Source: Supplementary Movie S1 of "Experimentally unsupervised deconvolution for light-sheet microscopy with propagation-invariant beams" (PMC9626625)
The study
The authors train a neural network to deconvolve light-sheet microscopy images taken with Airy or Bessel beams, whose side lobes add structured blur. Training uses simulated images made with the known point-spread function plus unpaired real images. They test it on beads, mouse oocytes and embryos, mouse brain and fish.

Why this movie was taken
It applies the method to data made openly available by another group: a timelapse of a developing medaka embryo imaged by multiphoton light-sheet microscopy with a Bessel beam, 78 hours past fertilisation at t = 0. Each frame is a maximum intensity projection, in the xz (cross-sectional) plane according to the supplement. Left, LR: the low-resolution images as provided. Right, DL: the same images after deep-learning deconvolution. Greyscale is fluorescence; the text available does not name the label, the fish line or the structures. The printed clock runs from 0 to 4330 min, with distinct frames apparently about 10 min apart. No scale bar is visible in the frames seen.

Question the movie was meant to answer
How do the original and network-processed images of the same embryo compare over the timelapse, and what changes in the embryo can be followed in each?

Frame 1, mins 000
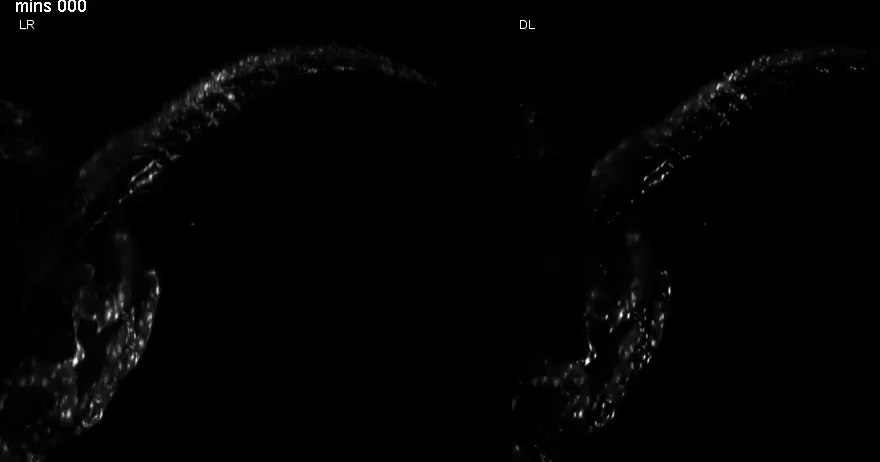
This is a medaka embryo about three days after fertilisation. From other work, by this age the heart beats, blood circulates and the body lies along a large yolk that feeds it. The label is not named here, but the film closely matches an open time-lapse of an FLT4-EGFP line, a lymphatic endothelial reporter, followed from about 80 h to hatching (PMC8137944). Endothelium is therefore the likely labelled tissue, and each spot is probably one cell.

Now the labelled cells form two populations. One follows the arched trunk and tail, with short beaded strands near its base. The other lines thin-walled tubes that together bulge outward as a dome. The companion en-face view of the same embryo shows these as separate vessels winding over a rounded surface, so they are probably yolk vessels seen edge-on, and the dark spaces between them are probably bare yolk surface rather than lumens. The large dark region under the arch lies outside this dome, so it is probably the surrounding medium.

Deconvolution resolves smeared clusters into separate points, but tissue that is faint keeps only about half its brightness while the brightest cells keep nearly nine tenths, so a gap there need not mean absent cells. The processed panel also crops off the tail tip.

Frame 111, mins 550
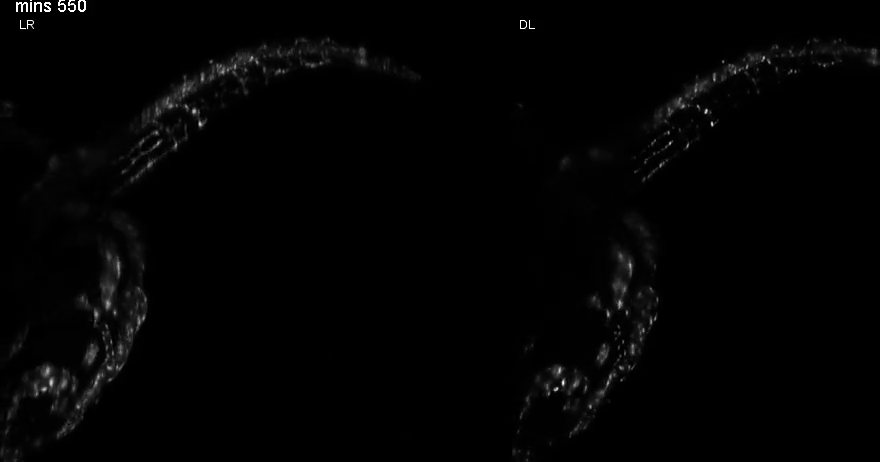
A few chains of endothelial cells are lengthening along the trunk toward the tail. Near the trunk's base, beaded strands that were short at the start become longer parallel lines, and their leading ends draw closer to the nearest loops, even though the whole trunk is sliding toward its base. Migration of cells in a chain would do this; in the probable source dataset, cells forming the dorsal lymphatic migrate posteriorly (PMC8137944). Farther out, the scattered band of cells sorts into a row of open loops at repeated intervals, which suits segmental vessels joining longitudinal ones.

On the yolk, the vessels shift as a set. A compact cell cluster tied by a fine strand to the vessel above parts from the lower vessel by about 320 min and then seems to near the opposite wall. The en-face view still shows it standing apart at the yolk's edge, so the narrowing is partly overlap. The beaded double row matches a narrow side branch. From about 280 min an upright length of vessel emerges above.

Because trunk and yolk vessels move together, slow turning of the embryo probably explains much of the change on the yolk, beyond any remodelling.

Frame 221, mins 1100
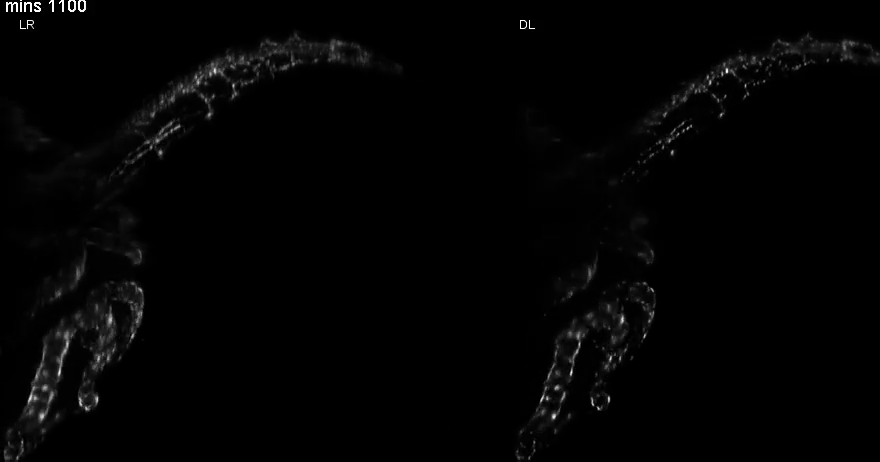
The yolk vessels draw apart into distinct tubes as the yolk surface turns. By 740 min the hanging cluster overlaps the wall it was approaching, but en face it remains a separate small body at 1100 min, so it has not merged. From about 820 min an arch opens. The en-face view shows one vessel winding in broad bends over the yolk, so the arch is one of these bends seen from the side, and the enlarging space within it lies between vessel limbs rather than being a lumen. The ring of cells at the arch's lower end is probably a tube seen end-on, because a limb at that level runs straight along this line of sight. The dark gap that appears by about 1010 min separates two vessels that only overlapped before.

In the trunk, the beaded strands keep extending tailward and draw together, and their leading end nearly reaches the next rung. The loops become better outlined, and small peaks appear on the outer edge, perhaps sprouts. The rungs continue to slide toward the trunk's base, so the strand's tailward advance is against the tissue's drift and probably reflects cell migration or growth.

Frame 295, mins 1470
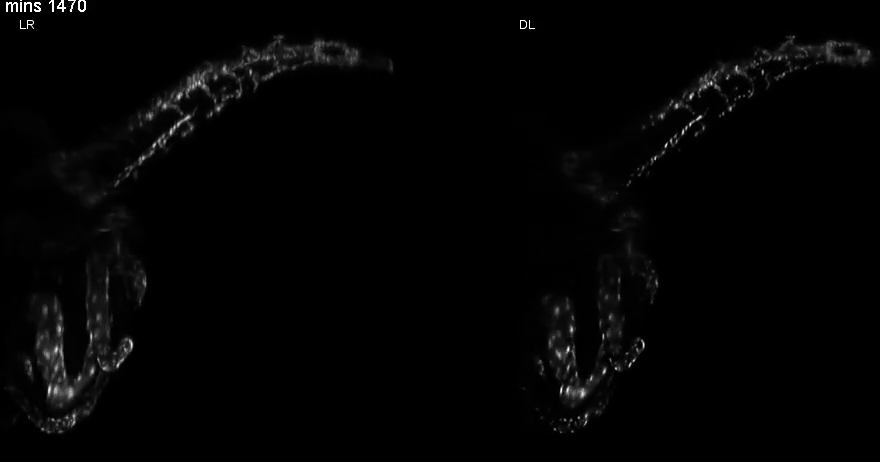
A yolk vessel turns into view as a wide tube with a hairpin bend, and the trunk's strand passes one of its rungs. A second limb appears at the edge of view by about 1220 min and moves inward, so by 1470 min two cell-studded limbs join at a U-turn. The en-face view shows both limbs lying side by side at the yolk's edge, with another labelled vessel beneath. The trunk slides toward its base over the same period, so slow turning of the whole embryo is a strong explanation for the hairpin's arrival.

The ring swells by 1280 min, then lengthens into a blunt finger. This is what a limb seen end-on would do as it tilts, so it need not be a closed end. Between 1340 and 1410 min the arch fades to a weak arc, as its limb turns out of clear view.

In the trunk, the paired beaded strands converge into nearly one line, first at the leading end. They converge in the en-face view too, so this is more than overlap. The leading end passes a tracked rung at about 1350 min, fitting a cell chain advancing tailward. The loops form a regular ladder, and a closed loop sharpens near its far end.

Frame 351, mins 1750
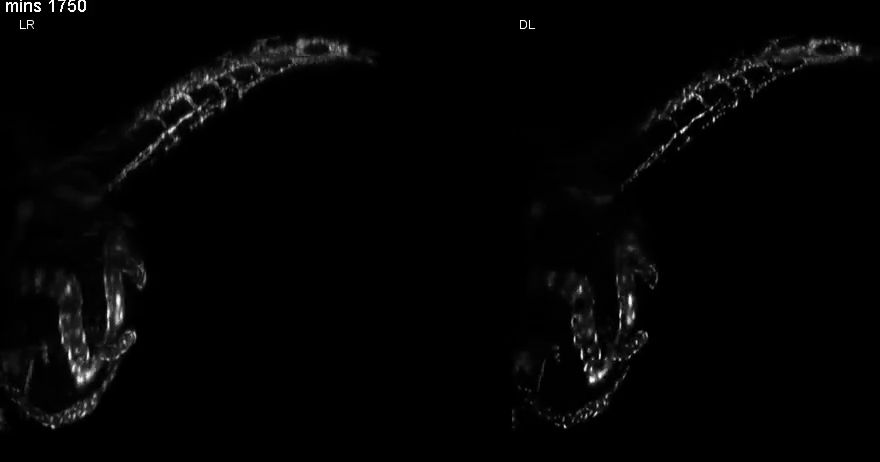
The hairpin vessel is being carried past its neighbours rather than deforming in place. Both limbs slide toward the blunt finger, which stays almost fixed, and the bend lifts off the beaded layer below, widening the dark space between them. From about 1610 min the limb that entered last shows a second turn at its top, so the vessel is sinuous. The beaded layer now runs as a continuous curve up to the finger. The en-face view shows why: layer and finger are parts of a second yolk vessel that folds back on itself, and the hairpin only crosses it in this projection.

The limb nearer the finger narrows and some of its labelled cells look stretched lengthwise. Endothelium elongates along flow in other vessels, so this is plausible here, but no flow is visible, and rotation could also narrow the profile.

The trunk's strand keeps growing tailward past further rungs and brightens, while the ladder and terminal loop keep their order. Its far end shifts and the terminal loop flattens only after about 1700 min, more like a small bend or twist than growth.

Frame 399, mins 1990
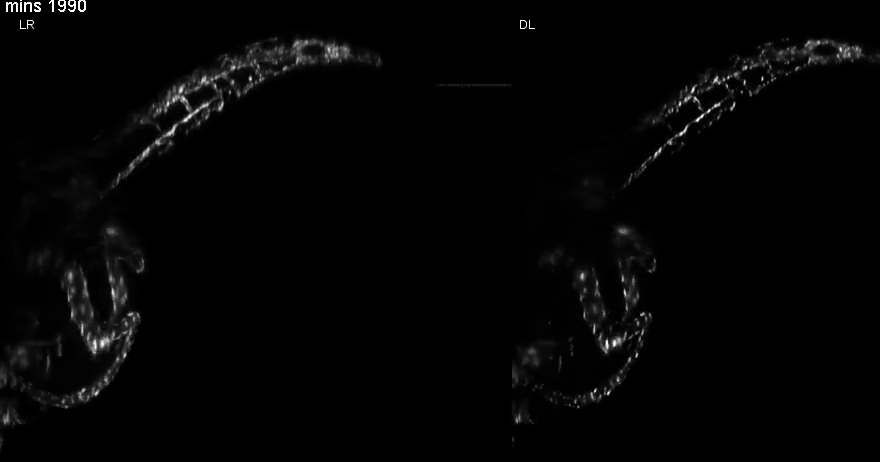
The yolk vessels are pulling up toward the trunk in jerks, with their parts moving unequally. The hairpin's bend rises by 1830 min, slips back at 1870, then jumps by 1910 and ends highest at 1990; the beaded vessel below and its finger-like turn also rise, but less, and the hook least. The bend therefore nears the hook, the limbs look shorter and the dark space beneath widens. The torn-looking tube at 1870 shows that tissue moved during the scan, so twitching or tilting adds to the slower turning. Embryos of this age can twitch, though none is directly seen.

The finger and bend now meet as one V-like path. En face a dark gap still separates the hairpin from the folded vessel beside it, so the V is two vessels overlapping rather than one tube. A faint rounded outline also appears there beneath them, perhaps part of the head.

In the trunk, some rungs straighten and the strand reaches farther tailward as a nearly continuous line. That suits a growing longitudinal vessel meeting segmental ones. The terminal loop reopens, so its earlier flattening was probably a reversible twist.

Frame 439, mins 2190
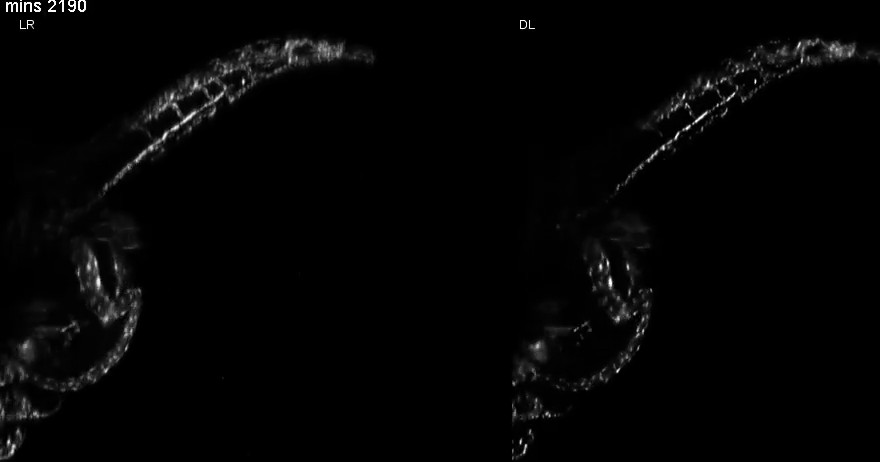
The head is coming into view as the yolk vessels climb. En face, a round structure with a central spot becomes clear beneath the vessels by 2190 min, most simply an eye with its lens. In this side view it lies in the dark space inside the beaded vessel's curve, so the short strands there probably belong to its rim, and the labelled tissue appearing below is probably more of the head.

The vessels do not rise smoothly. The hairpin's bend climbs until about 2130 min, slips back until 2170, then moves up sharply by 2190; the beaded vessel follows less far. The doubled bend at 2060 suggests movement during the scan, so twisting or tilting probably adds to slow turning. The V-shaped join persists, but the en-face view still separates hairpin and folded vessel.

In the last step the limbs draw together, the one nearer the finger dims and thins, and the other shows bright, lengthwise-stretched cells. The hook blurs from about 2090 min, probably turning out of clear view.

The trunk's strand has passed more rungs and closed much of its distance to the terminal loop, while the rungs keep their spacing, so the strand itself is extending.

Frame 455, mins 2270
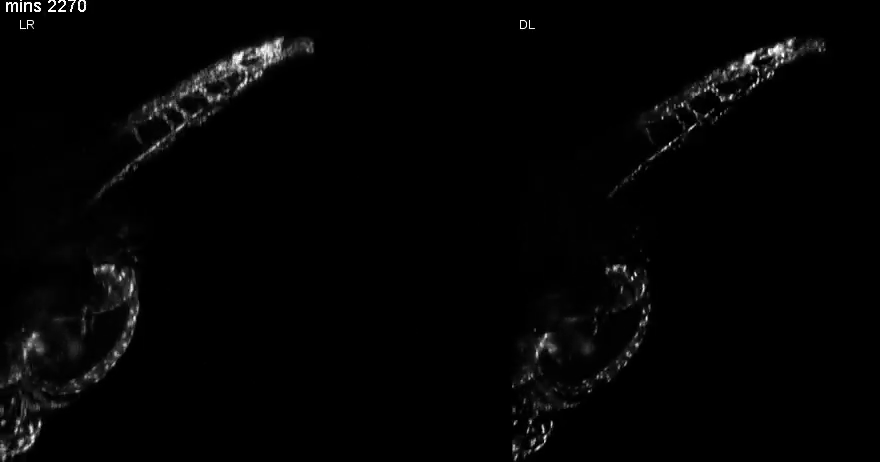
The embryo makes an abrupt, brief change of posture. Trunk and yolk vessels shift little from 2200 to 2240 min; by 2250-2260 the hairpin's bend lifts against the top of the beaded vessel. At 2270 the tail is straight, its visible length is shorter and its tip is pulled back toward the body. Growth cannot do this in ten minutes, so a muscle-driven flick, or a roll of the embryo, is likely.

Only part of the embryo is caught in the new posture. Near the tail everything is in the new arrangement, while the eye, beaded vessel and deeper head tissue remain where they were at 2260. The hairpin is cut off along a straight line between them, in both projections. The embryo therefore moved while the volume was being scanned, and the compact pouch capping the beaded vessel is the lower end of the hairpin, not a remodelled tube.

The ladder survives, so its rungs and strand are a stable network carried with the body. The strand dims, the rungs spread and labelled cells crowd near the tip, as expected if the tail has rolled or foreshortened.

The eye's central spot is now visible inside the beaded vessel's curve.

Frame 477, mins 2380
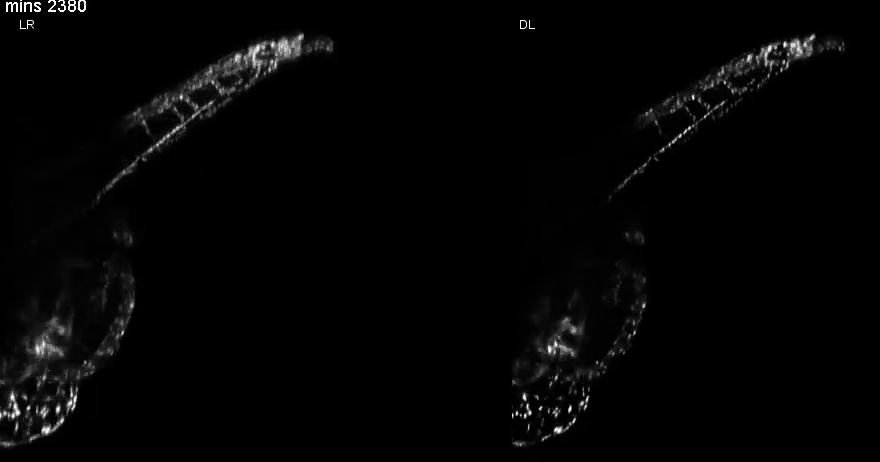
The embryo switches back and forth between two postures, so most of this interval is reversible movement rather than growth. By 2280 min the tail has bent and lengthened again and the whole hairpin vessel is back, so it was not remodelled at 2270. This posture holds to 2310, the tail partly shortens and the hairpin largely vanishes at 2320, and both return from 2330 to 2360. At 2370 the hairpin is again mostly gone while the tail is still long; by 2380 the tail has shortened too. Muscle-driven twisting is the likely cause, since fish embryos move spontaneously, though the ten-minute spacing hides the contractions. Tail and head were scanned at different moments, so the order within one switch is uncertain.

A rounded sac studded with bright, elongated cells, already partly visible at the edge, swings further into view at 2320 and 2380 beneath the beaded vessel. En face it lies next to the eye-like structure and is distinct from it. Its cells suit endothelium, perhaps of the heart or of vessels over part of the head, but that is a guess.

The trunk ladder and strand survive each switch. Slow growth must be judged between matching postures.

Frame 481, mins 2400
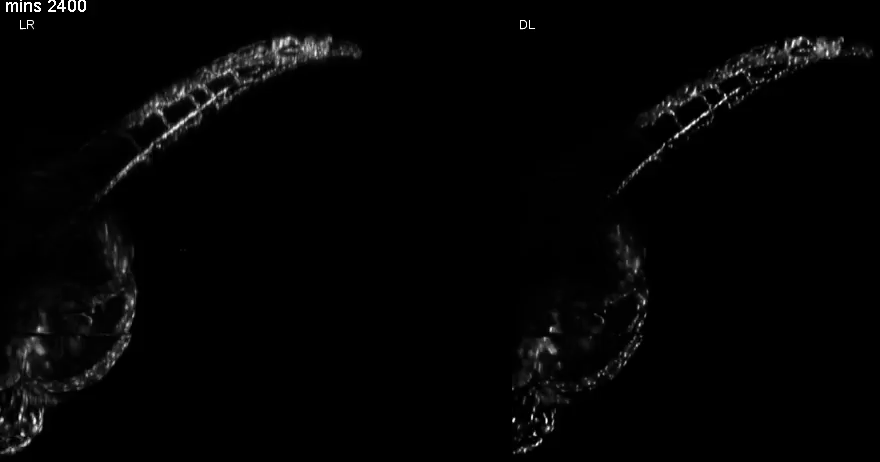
The embryo swings back toward its bent posture, this time through an intermediate one. The tail keeps its short, straight form at 2390 min, then curves and lengthens by 2400, while the sac of elongated cells, still prominent at 2390, withdraws from view. Sac and tail have thus both changed by the same frame, which fits a body twist, probably muscle-driven. A sharp break across the beaded vessel at 2400 suggests the tissue jerked during the scan.

The return is incomplete: most of the hairpin does not reappear, so the embryo takes up more than two postures. The cap of lengthwise-stretched cells above the beaded vessel matches, in the en-face view, the short stub of the hairpin that is still exposed. At 2390 a thin outer arc stands apart from the row of cells inside it. The en-face view shows the curved edge of the eye on one side and the yolk vessel beside it, so these are probably two different structures rather than two walls of one organ. By 2400 the beaded vessel again sweeps round the dark space that holds the eye.

The trunk ladder again survives, with a faint extra rung toward the body, probably brought into view rather than newly sprouted.

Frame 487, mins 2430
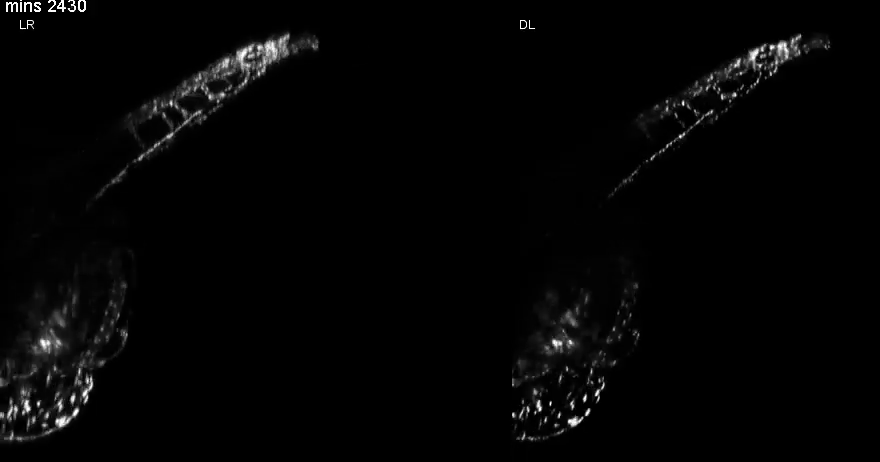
The embryo twists back into its straight-tailed posture. At 2410 min the tail is still bent and long, and the cap of elongated cells, the exposed end of the hairpin, is broader. By 2420 the cap has faded and the sac has swung further into view, yet the tail has hardly moved. At 2430 the tail is straight with its tip drawn back, and the sac is larger still. Head and yolk have therefore started to turn by the frame in which the tail still looks bent. This may mean the front rolls first, or that the movement began partway through a scan, since tail and head are recorded at different moments. Muscle contraction is the likely driver. The sac's sudden enlargement is exposure, not growth.

The beaded yolk vessel steepens, and a thin, sparsely cellular loop bulges from its outer side. A similar arc appeared at 2390, so it is a real structure that returns with this posture. En face its level matches the lower edge of the eye, so it is probably a fine vessel or rim there rather than a second wall of the beaded vessel.

The trunk ladder survives again, its rungs outlining wider spaces, as a tilted but stable network would.

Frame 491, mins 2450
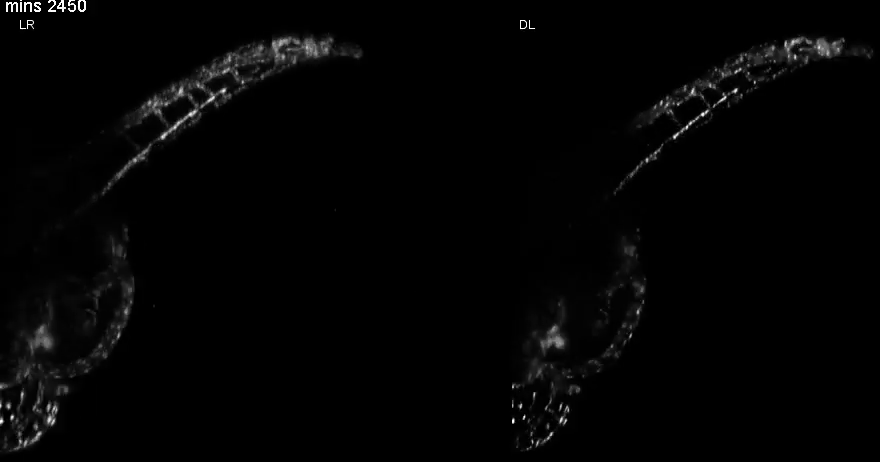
The embryo leaves its straight-tailed posture in two stages. By 2440 min the tail has already lengthened nearly halfway, while the head tissue changes less: a bright inner cluster dims, the outer loop opens and the sac stays exposed. By 2450 the tail is curved and long again and the sac retreats. Here the tail appears to start before the front, opposite to the order at 2420, so neither end consistently leads. Separate twitches, or a twist caught at different moments of a scan, would both do this, and muscle contraction remains the likely driver.

The beaded yolk vessel again sweeps around the dark space that holds the eye, under a small cap of elongated cells, much as at 2400, so this is probably a posture the embryo revisits. Cells lie along both edges of the vessel, as expected of a tube. Fine branching strands project into the space, probably small vessels or parts of the eye's edge. The outer loop vanishes, as the eye's lower margin turns from view.

The trunk ladder survives with clearer rungs, and the faint rung nearest the body reappears, supporting exposure rather than sprouting.

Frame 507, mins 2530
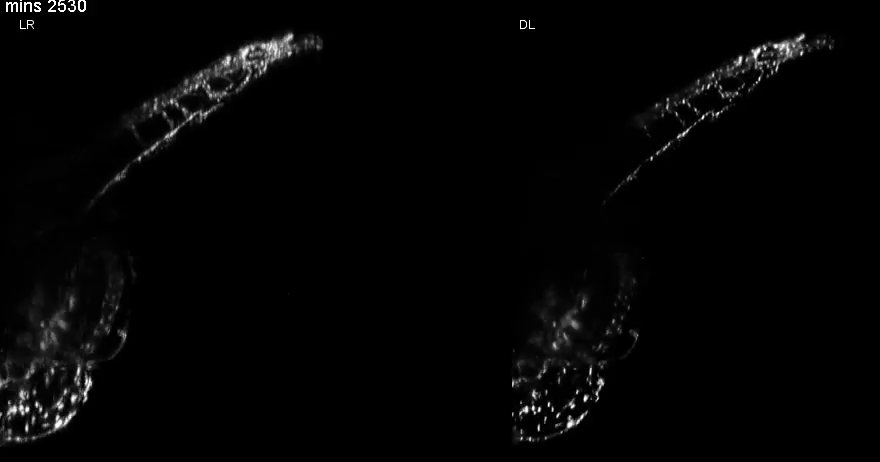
The embryo makes two more excursions into its straight-tailed posture, separated by about 30 minutes of relative stillness. By 2460 min the tail has shortened and the sac has swung further out, and at 2470 the posture is fully straight. At 2480 the tail has begun to lengthen, yet the sac is still fully exposed, so front and tail look only loosely coupled, although they are scanned at different moments. From 2490 to 2520 the embryo lies in a less strongly bent posture than before, the sac slipping back only slightly; by 2530 it flips once more. Each return is therefore less complete, and most of the hairpin vessel stays hidden.

The fine outer loop is present at 2470 and 2480 and again at 2530, in the same place where the sac meets the beaded vessel, and is absent between. En face, the straight posture brings a rounded eye outline into view with a bright spot on its lower edge, and the loop fits that edge. In the bent posture the yolk vessel shows cells along both edges and the fine inner strand returns.

The trunk ladder persists throughout, and switching of posture still masks any slow vessel growth here.

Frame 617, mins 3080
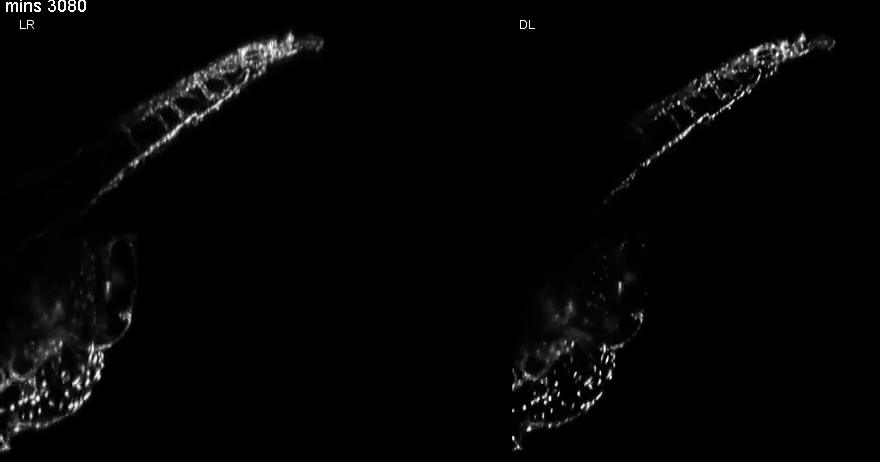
The trunk's longitudinal strand grows to the end of the ladder. The embryo now stays mostly straight-tailed, apart from bends near 2660 and 2720 min, so similar postures can be compared. At 2530 the bright strand ends partway along the ladder; by 2800 it has extended well beyond that point, and by 2990-3080 it reaches the terminal loop, brighter and more continuous, while the rungs keep their layout. A growing vessel, or a chain of migrating cells filling in toward the tail, would do this. The probable source dataset reports posterior migration and linking of cells forming the dorsal lymphatic (PMC8137944), so that is my favoured guess.

Up front, the eye turns more squarely into view. The fine outer loop extends, with a torn view at 2850, into a nearly closed oval by 2990, and en face it matches a ring around a central lens-like spot, with a bright cell cluster on its lower rim. The beaded yolk vessel, which lies beside the eye, fades to sparse rows of cells. The eye also creeps slowly toward the tail.

A bright streak on the oval's inner side, strong by about 2920-2990 and shorter at 3080, lies outside the eye's ring en face; it may be reflective pigment or a scan artefact.

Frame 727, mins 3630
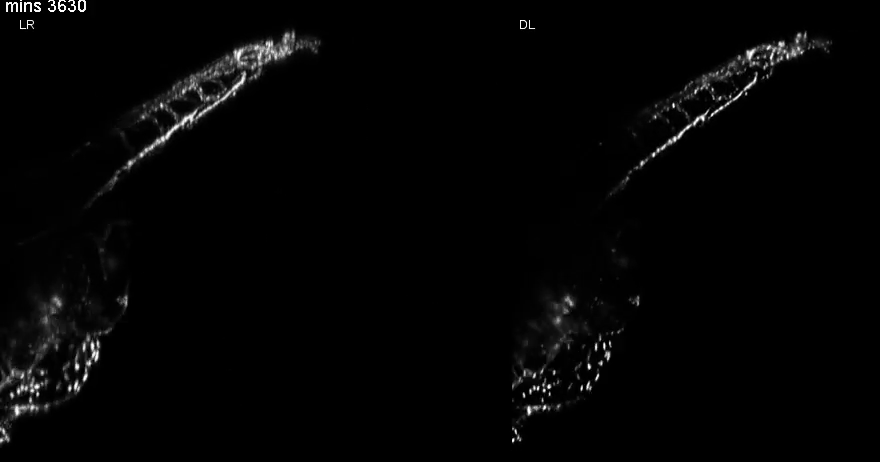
The embryo holds its straight-tailed posture in every view here, with small shifts of tail and front near 3260 and 3540 min, so slower change is easier to judge. The trunk's strand, now spanning the ladder to the terminal loop, becomes straighter and more even, most clearly by 3630, while the rungs keep their layout. A short parallel line lies beside it near the ladder's middle. Newly joined endothelial cells aligning and filling in would do this, though a slight roll could also stack its cells.

The sac gradually looks smaller: its lower edge rises, fewer cells fill its interior, and cells along its outer side stand out as lengthwise-stretched rows. Organ reshaping is possible, but the eye beside it is also creeping toward the tail, so slow turning could expose less of the sac.

The eye's oval rim fades, yet the cell cluster on its edge persists as a landmark. Since the trunk strand stays bright, general bleaching is unlikely; tilting or light-absorbing eye pigment could dim it. The streak beside the eye is small at 3170, absent at 3260, back as bright beads near 3350 and reduced to a faint strand by 3630, so it comes and goes with small tilts. The diffuse patch of tissue next to the eye brightens.

